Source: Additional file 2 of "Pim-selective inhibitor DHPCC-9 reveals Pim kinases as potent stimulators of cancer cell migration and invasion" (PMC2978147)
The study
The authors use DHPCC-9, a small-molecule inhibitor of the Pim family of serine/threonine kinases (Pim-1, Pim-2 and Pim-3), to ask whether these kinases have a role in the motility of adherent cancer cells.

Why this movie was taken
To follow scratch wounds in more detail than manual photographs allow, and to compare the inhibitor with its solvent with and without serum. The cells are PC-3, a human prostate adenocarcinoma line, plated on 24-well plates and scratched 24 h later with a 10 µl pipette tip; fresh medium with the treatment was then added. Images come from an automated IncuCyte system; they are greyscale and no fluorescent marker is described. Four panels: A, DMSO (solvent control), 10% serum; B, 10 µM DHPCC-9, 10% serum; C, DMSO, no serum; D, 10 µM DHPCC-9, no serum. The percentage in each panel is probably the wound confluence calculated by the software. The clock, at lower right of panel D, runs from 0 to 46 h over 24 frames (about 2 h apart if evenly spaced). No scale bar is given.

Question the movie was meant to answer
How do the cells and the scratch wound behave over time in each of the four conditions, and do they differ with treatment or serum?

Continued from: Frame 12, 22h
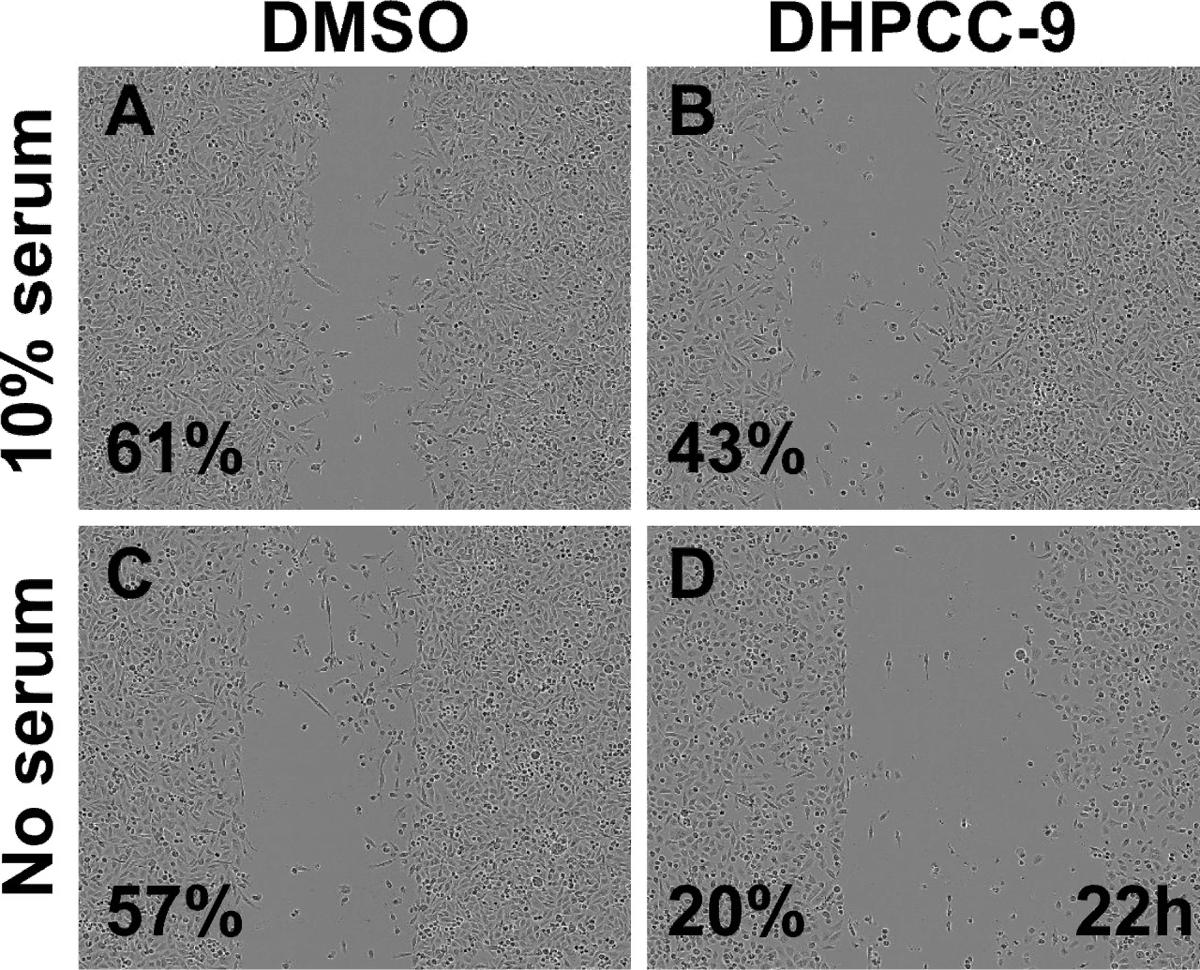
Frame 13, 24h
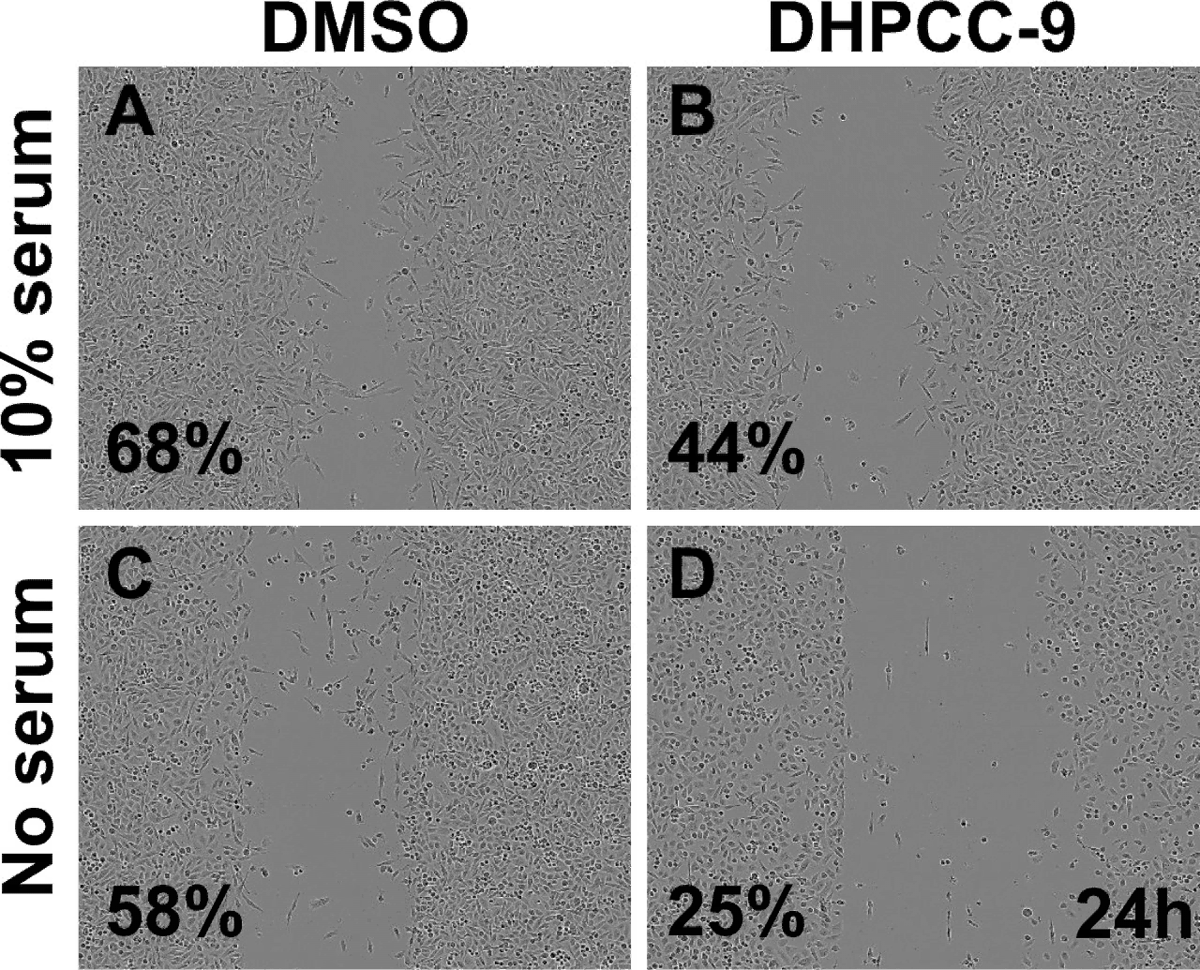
With serum, the solvent-treated cells keep crawling and the two fronts of A are close to meeting in places (61 to 68%). Elongated cells fan out from its right margin, pointing across the gap, and lower down a few stretched cells from the left nearly bridge it. This is the polarised, one-by-one advance expected of loosely attached PC-3 cells.

B gains only 1 point (43 to 44%), so its equal pace at 22 h did not last. Many of the loose cells seen then have gone from mid-gap, as they have in D, so they had not settled. Spindle-shaped cells still step inward from B's right margin, so losing strays probably masks some front advance, and this still looks like slowed crawling rather than arrest.

Without serum, C levels off (57 to 58%). Its strays rearrange and its left margin holds, while cells continue to collect beside the right edge; this supports over-scoring of its earlier jump. D's score gains 5 points (20 to 25%), but its cells do not: both fronts stay in place, the left edge is still straight, and the gap holds fewer loose cells than at 22 h. The rise is probably a scoring artefact, and D's fronts remain nearly arrested even though single strays stay stretched along the scratch.

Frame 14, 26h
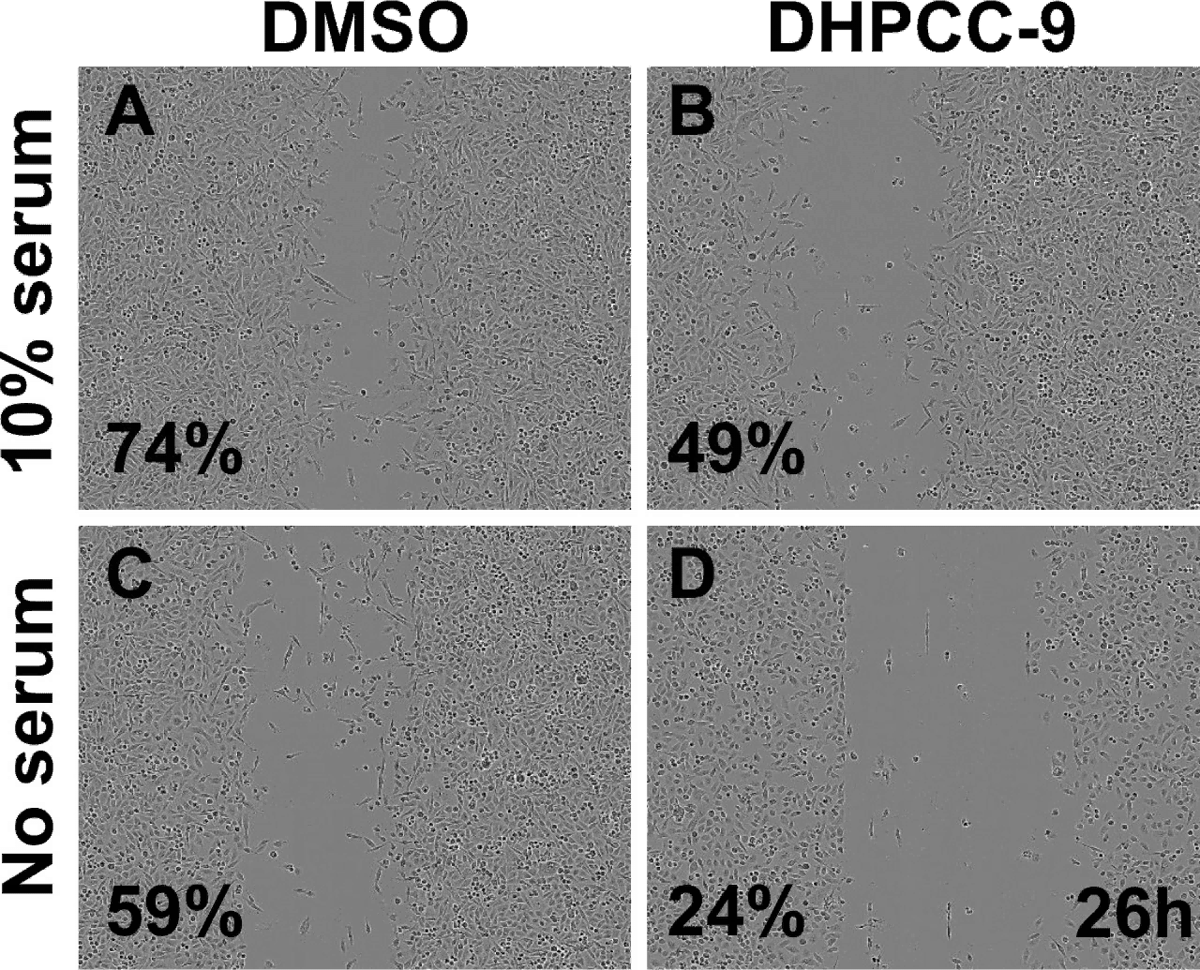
With serum, both populations keep crawling inward, and the inhibited cells pick up again after their pause: A gains 6 points (68 to 74%) and B 5 (44 to 49%). In A, cells from the two margins now almost form a bridge low in the gap. The long cell reaching from A's left margin stretches a little further but hardly moves its base, so extending a protrusion does not guarantee quick displacement; closure probably depends on many cells stepping and retracting in turn. In B, mid-gap strays rearrange and some are now spindle-shaped, so strays as well as margin cells contribute to its gain. From 20 h, B has gained 12 points to A's 19, which still fits slowed motility.

Without serum, the score barely changes in C (58 to 59%), yet its right side is moving: in the lower half, dense cells now stand beyond the straight line they held earlier, and the strip in front of the old margin has gone from about half to three-fifths covered. C's left margin stays on its line. So serum-free cells can cross such a line once enough of them collect there, and the flat score probably reflects its earlier overshoot. D (25 to 24%) does not advance. Elongated cells linger in its gap while its left edge stays straight, so keeping a migratory shape is not enough to move that front.

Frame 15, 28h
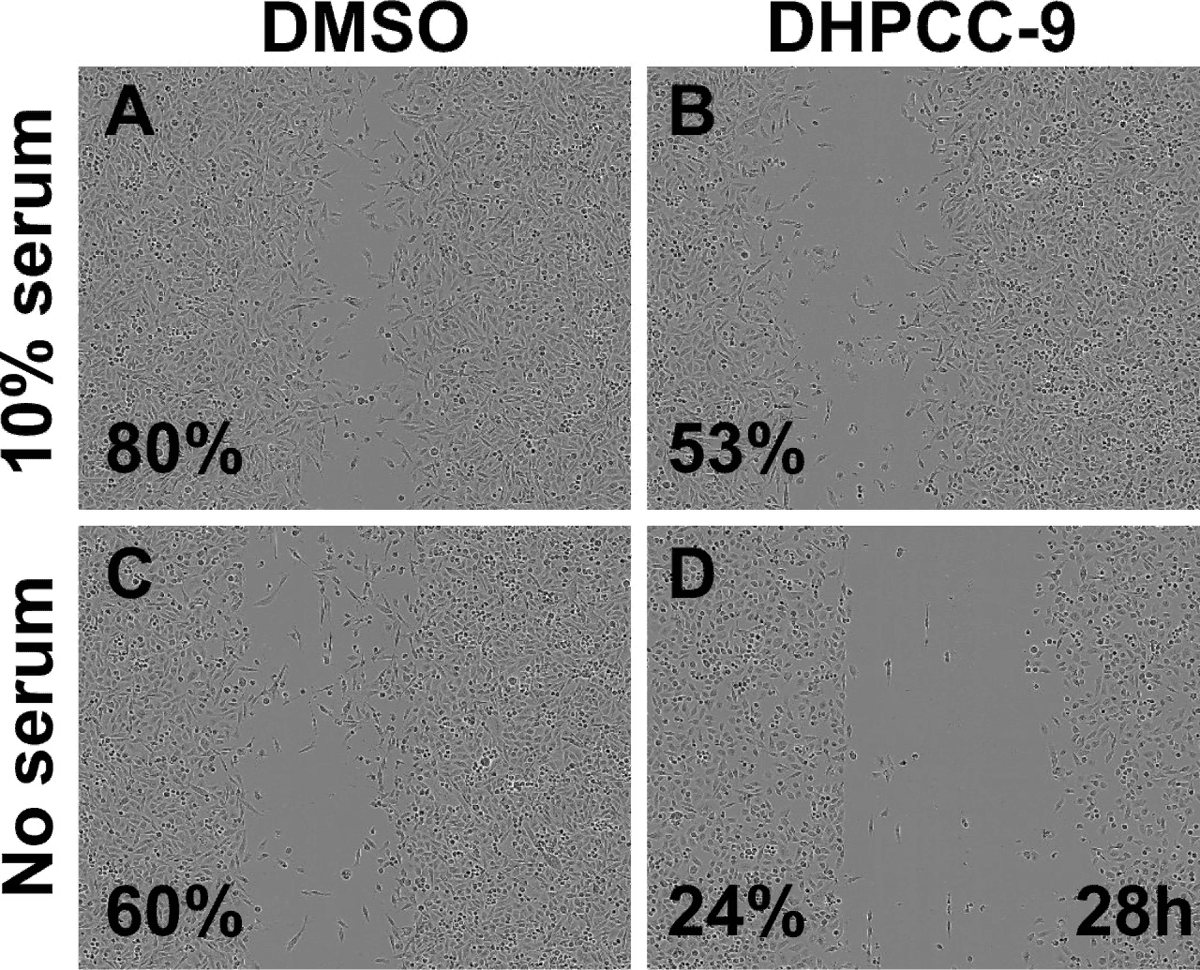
With serum, the cells keep crawling inward and the inhibited wound again lags: A gains 6 points (74 to 80%) and B 4 (49 to 53%). In A, the long cell that reached from the left has probably completed its step: a broad-fronted cell with the same granular look now sits where its tip had been, and margin cells have filled in behind. If it is the same cell, its body moved by about half its former length in 2 h, after holding its base for several hours, so the long protrusion did lead to displacement once the rear let go. Near the low bridge, two rounded cells now lie side by side where there was one, possibly a division, so proliferation may add to closure. In B, spread and spindle-shaped cells step from both margins into mid-gap and begin to span it sparsely, so cells under DHPCC-9 still polarise and move.

Without serum, C's strays change position and shape, yet its left margin stays straight and confluence barely changes (59 to 60%): individual motility persists with little front advance this time. D stays at 24%, and its most stretched strays hold their places along the scratch, so they look elongated but nearly immobile.

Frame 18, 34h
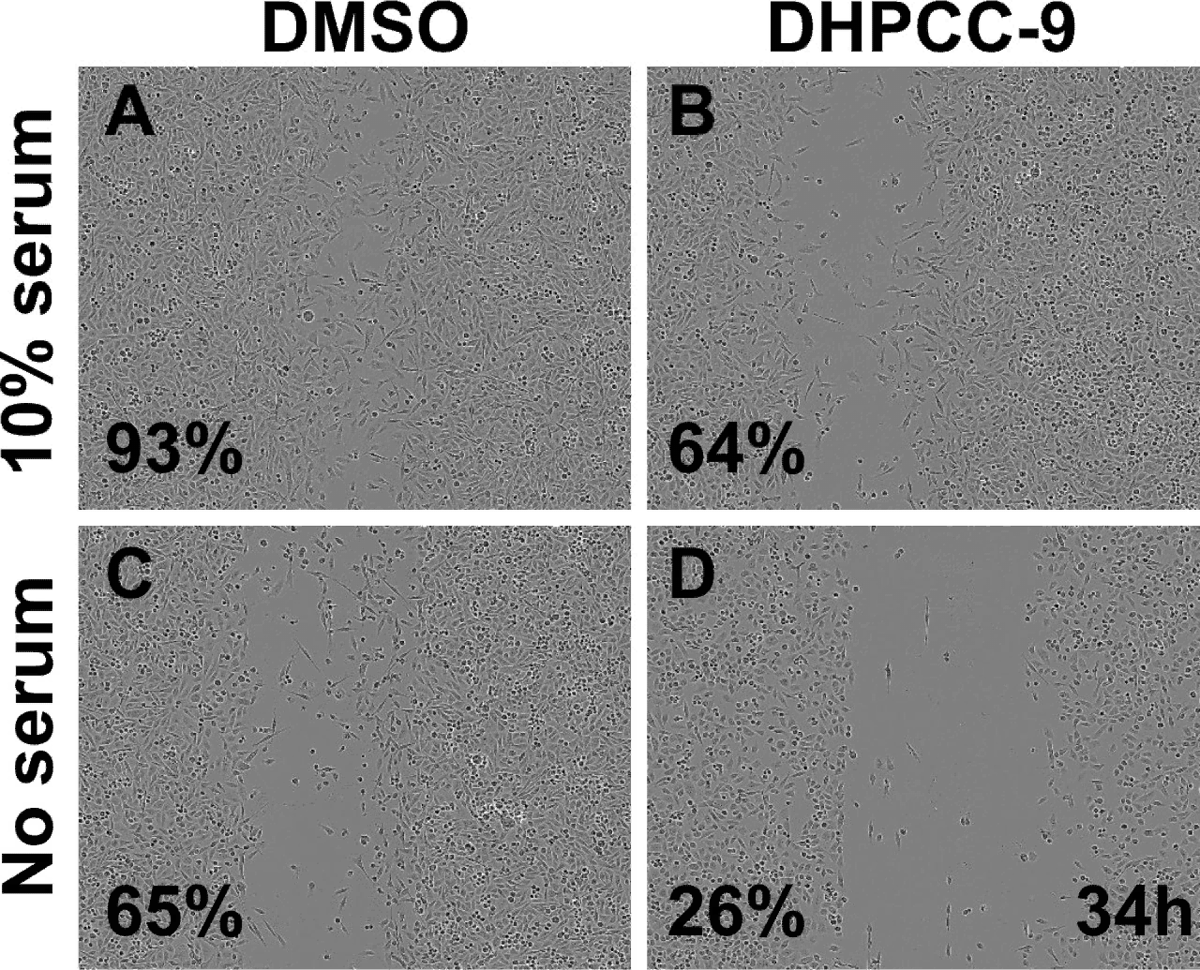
With serum, A's two populations have met along much of the wound, leaving only sparse spaces between cells. Its gain slows step by step (80 to 86, 90, then 93%), probably because free space is running out and contacts with oncoming neighbours redirect or restrain protrusions, not because motility is failing. B gains almost as much overall (53 to 64%), with elongated cells from both margins reaching across a still open gap. Since A is nearing its ceiling, this is not evidence that DHPCC-9 is wearing off; B is now about where A was at 22–24 h, so its cells are delayed, still without arrest.

Without serum, C gains slowly (60 to 65%). A few spindle cells step past its left margin, which otherwise holds, while cells thicken beside the right one until the strip beyond its old line is about three-quarters covered. So C's closure is one-sided: the right side creeps forward and the left hardly does. D barely changes (24 to 26%); its left edge stays straight and its most stretched strays remain in place, so these cells stay attached without productive crawling.

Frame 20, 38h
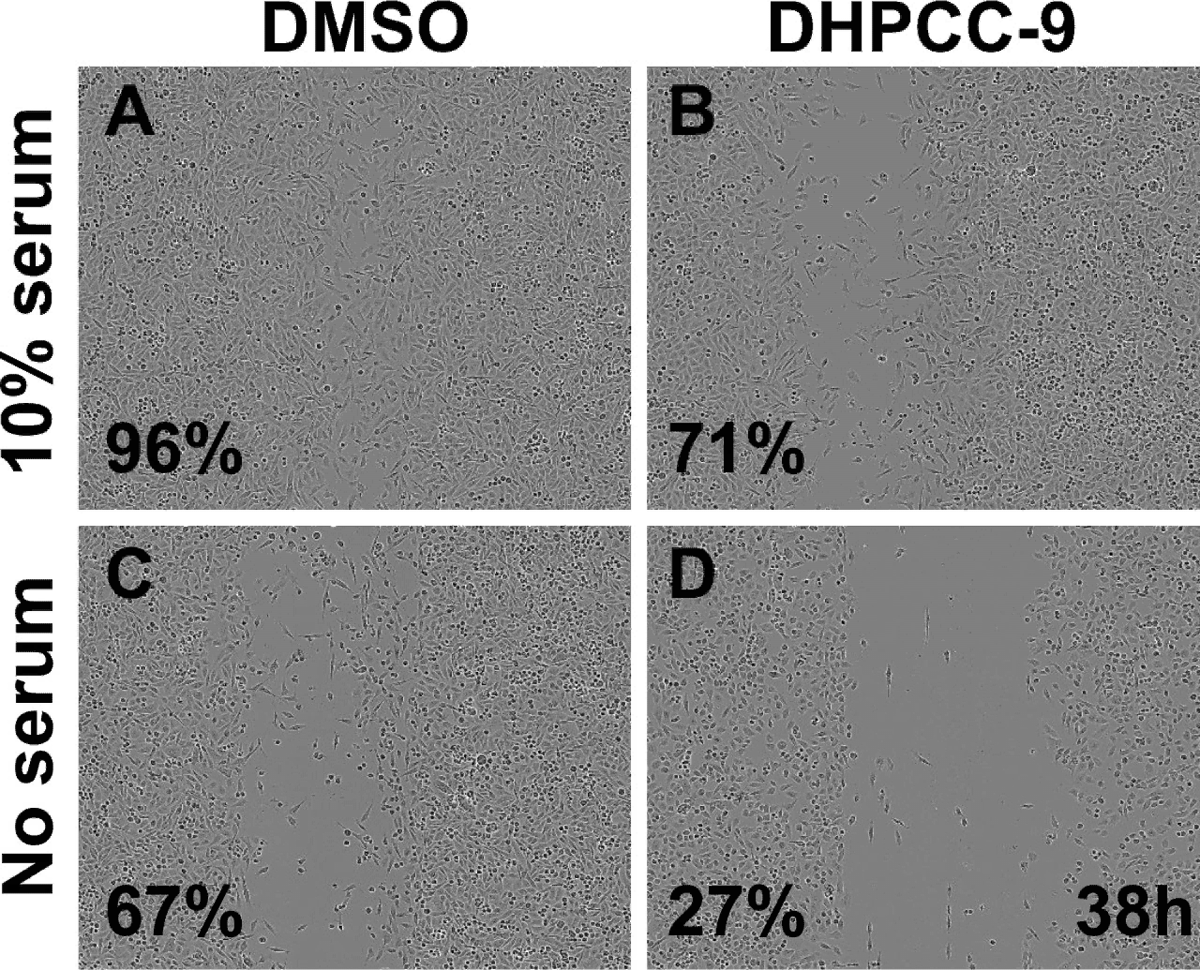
With serum, the solvent-treated cells have nearly run out of wound: in A, intermingled cells from both sides fill most of the former gap (93 to 96%), leaving small sparse patches. The inhibited cells keep crawling, so B gains more points (64 to 71%). Spindle-shaped cells reach inward from both margins and now span the lower gap loosely, while its upper part stays largely bare. Comparing at equal openness avoids A's ceiling: A covered the same 64–71% range in about 2 h, B in 4 h. This strengthens slowed motility under DHPCC-9, although any slower division would contribute too.

B now overtakes C (65 to 67%), whose strays shift position and shape while its margins scarcely advance; the creep noted at 34 h has not clearly continued. D (26 to 27%) keeps its straight left edge. Some stretched strays stay put and a few lower ones look more spindle-shaped, so cells there remain attached and able to change shape, but do not crawl effectively.

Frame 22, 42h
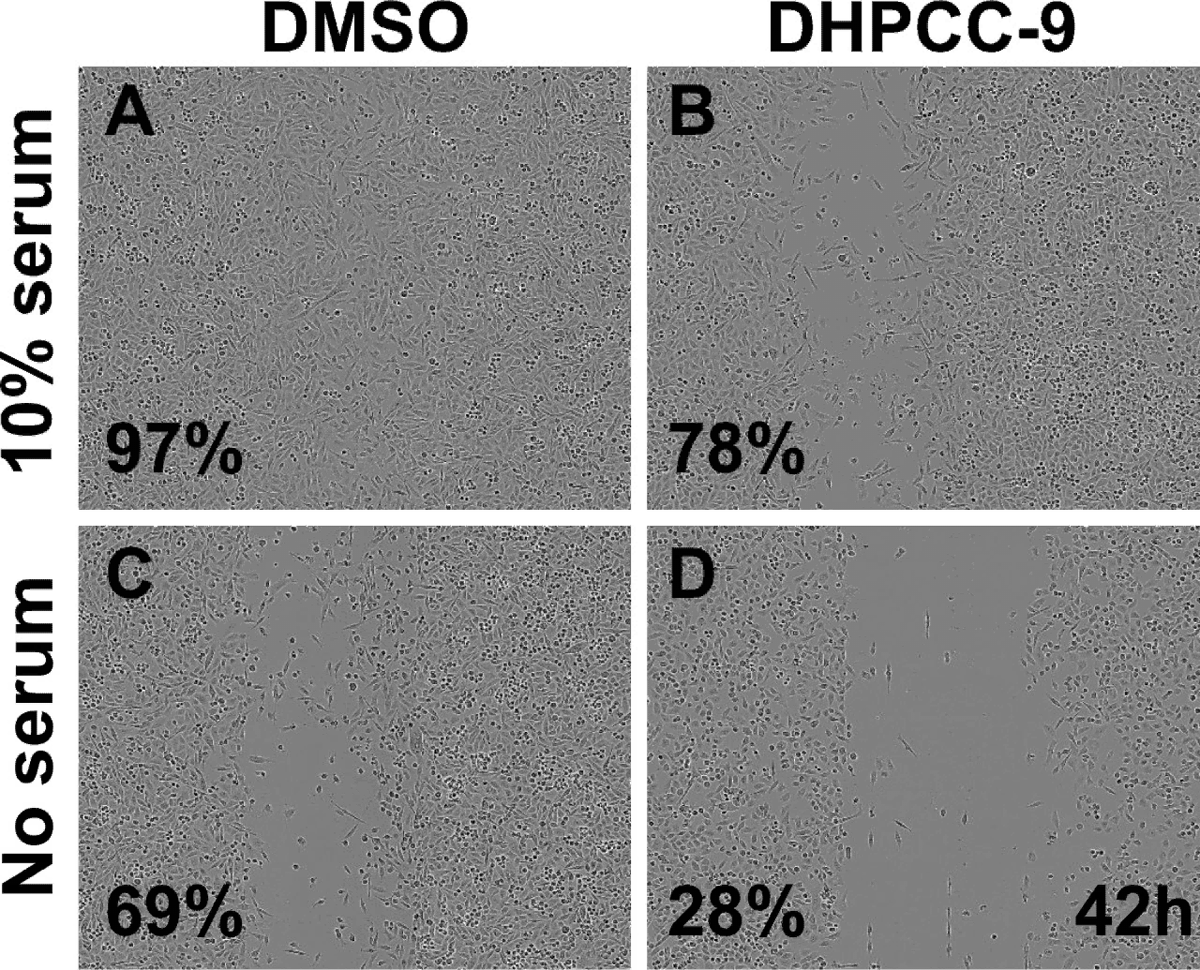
With serum, the solvent-treated cells have effectively finished closing. Intermingled spindle cells fill A's last low patch, and its plateau (96 to 97%) reflects lack of free space rather than lost motility. B's inhibited cells keep crawling (71 to 78%): cells from its two margins now meet loosely at mid-height and below, while pockets above and between stay bare. At similar openness A gained 12 points in 4 h (68 to 80%), against B's 7, so DHPCC-9 still appears to slow migration to about 60% of the solvent rate, with slower division a possible contributor.

Without serum, C's cells creep inward in the upper half, where both margins bulge and strays are plentiful, but its lower left edge stays straight (67 to 69%). So my doubt at 38 h that the creep continued was too strong. Matrix left by the strays may help locally. D (27 to 28%) stays nearly arrested: several stretched strays hold position and its left front does not advance.

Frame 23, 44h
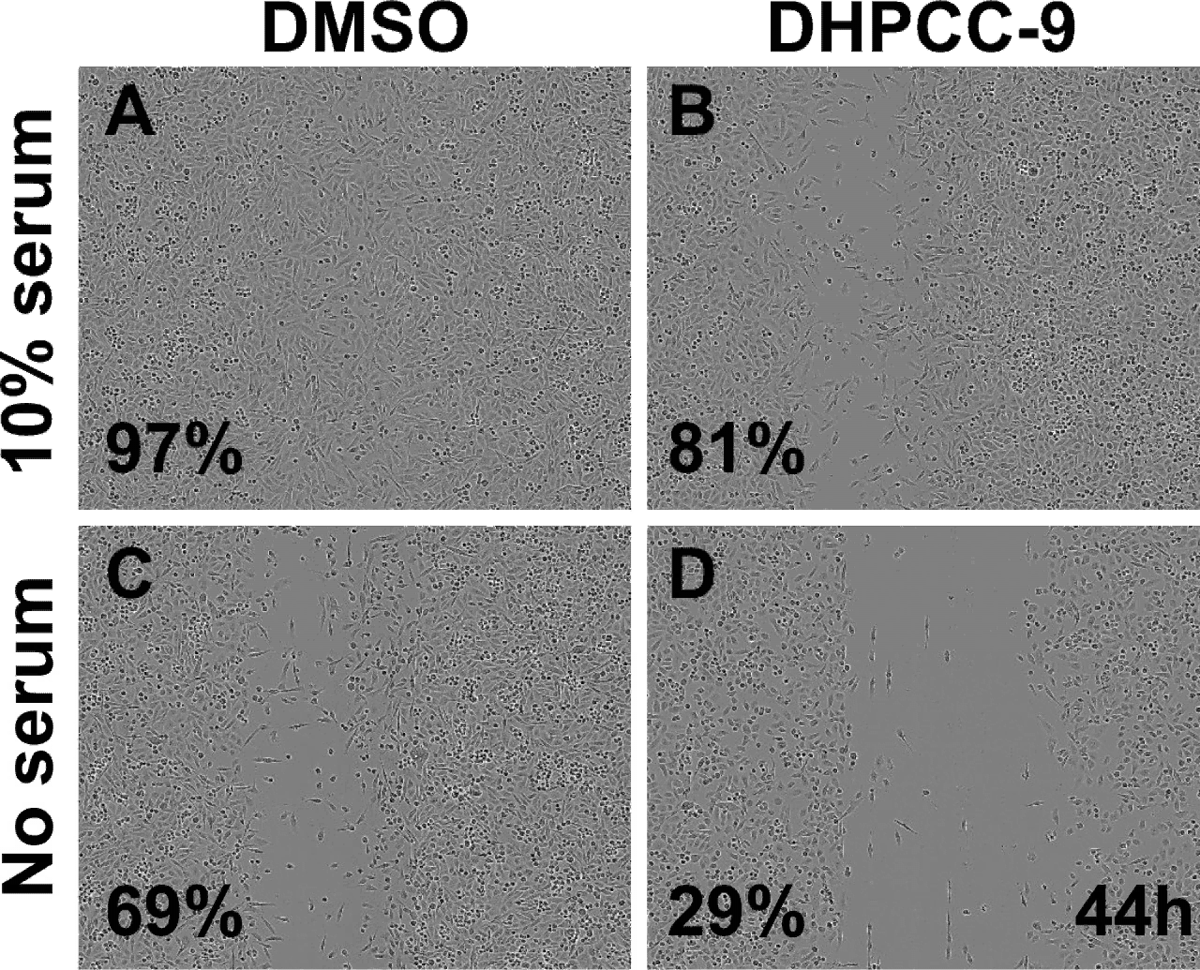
With serum, the inhibited cells keep crawling into the remaining space while the solvent-treated cells hold their closed layer (A stays at 97%). In B (78 to 81%), small and spindle-shaped cells are now scattered through the upper pocket that had stayed largely bare, and others still reach in at mid-height, although narrow open patches remain. From a similar start (80%), A gained 6 points in one interval against B's 3, so DHPCC-9 still seems to slow closure rather than stop it, though any slowing of division would contribute too.

Without serum, C's cells move without closing the wound (69% again): strays thin a little in the upper gap and more lie lower down. The left margin looks straighter but has not fallen back, so the slight upper creep I described at 42 h has held; what shifts now is the loose cells between the fronts. D (28 to 29%) remains nearly arrested, with its left edge straight and several stretched strays still in place. Their persistence suggests adhesion and elongation without effective crawling.

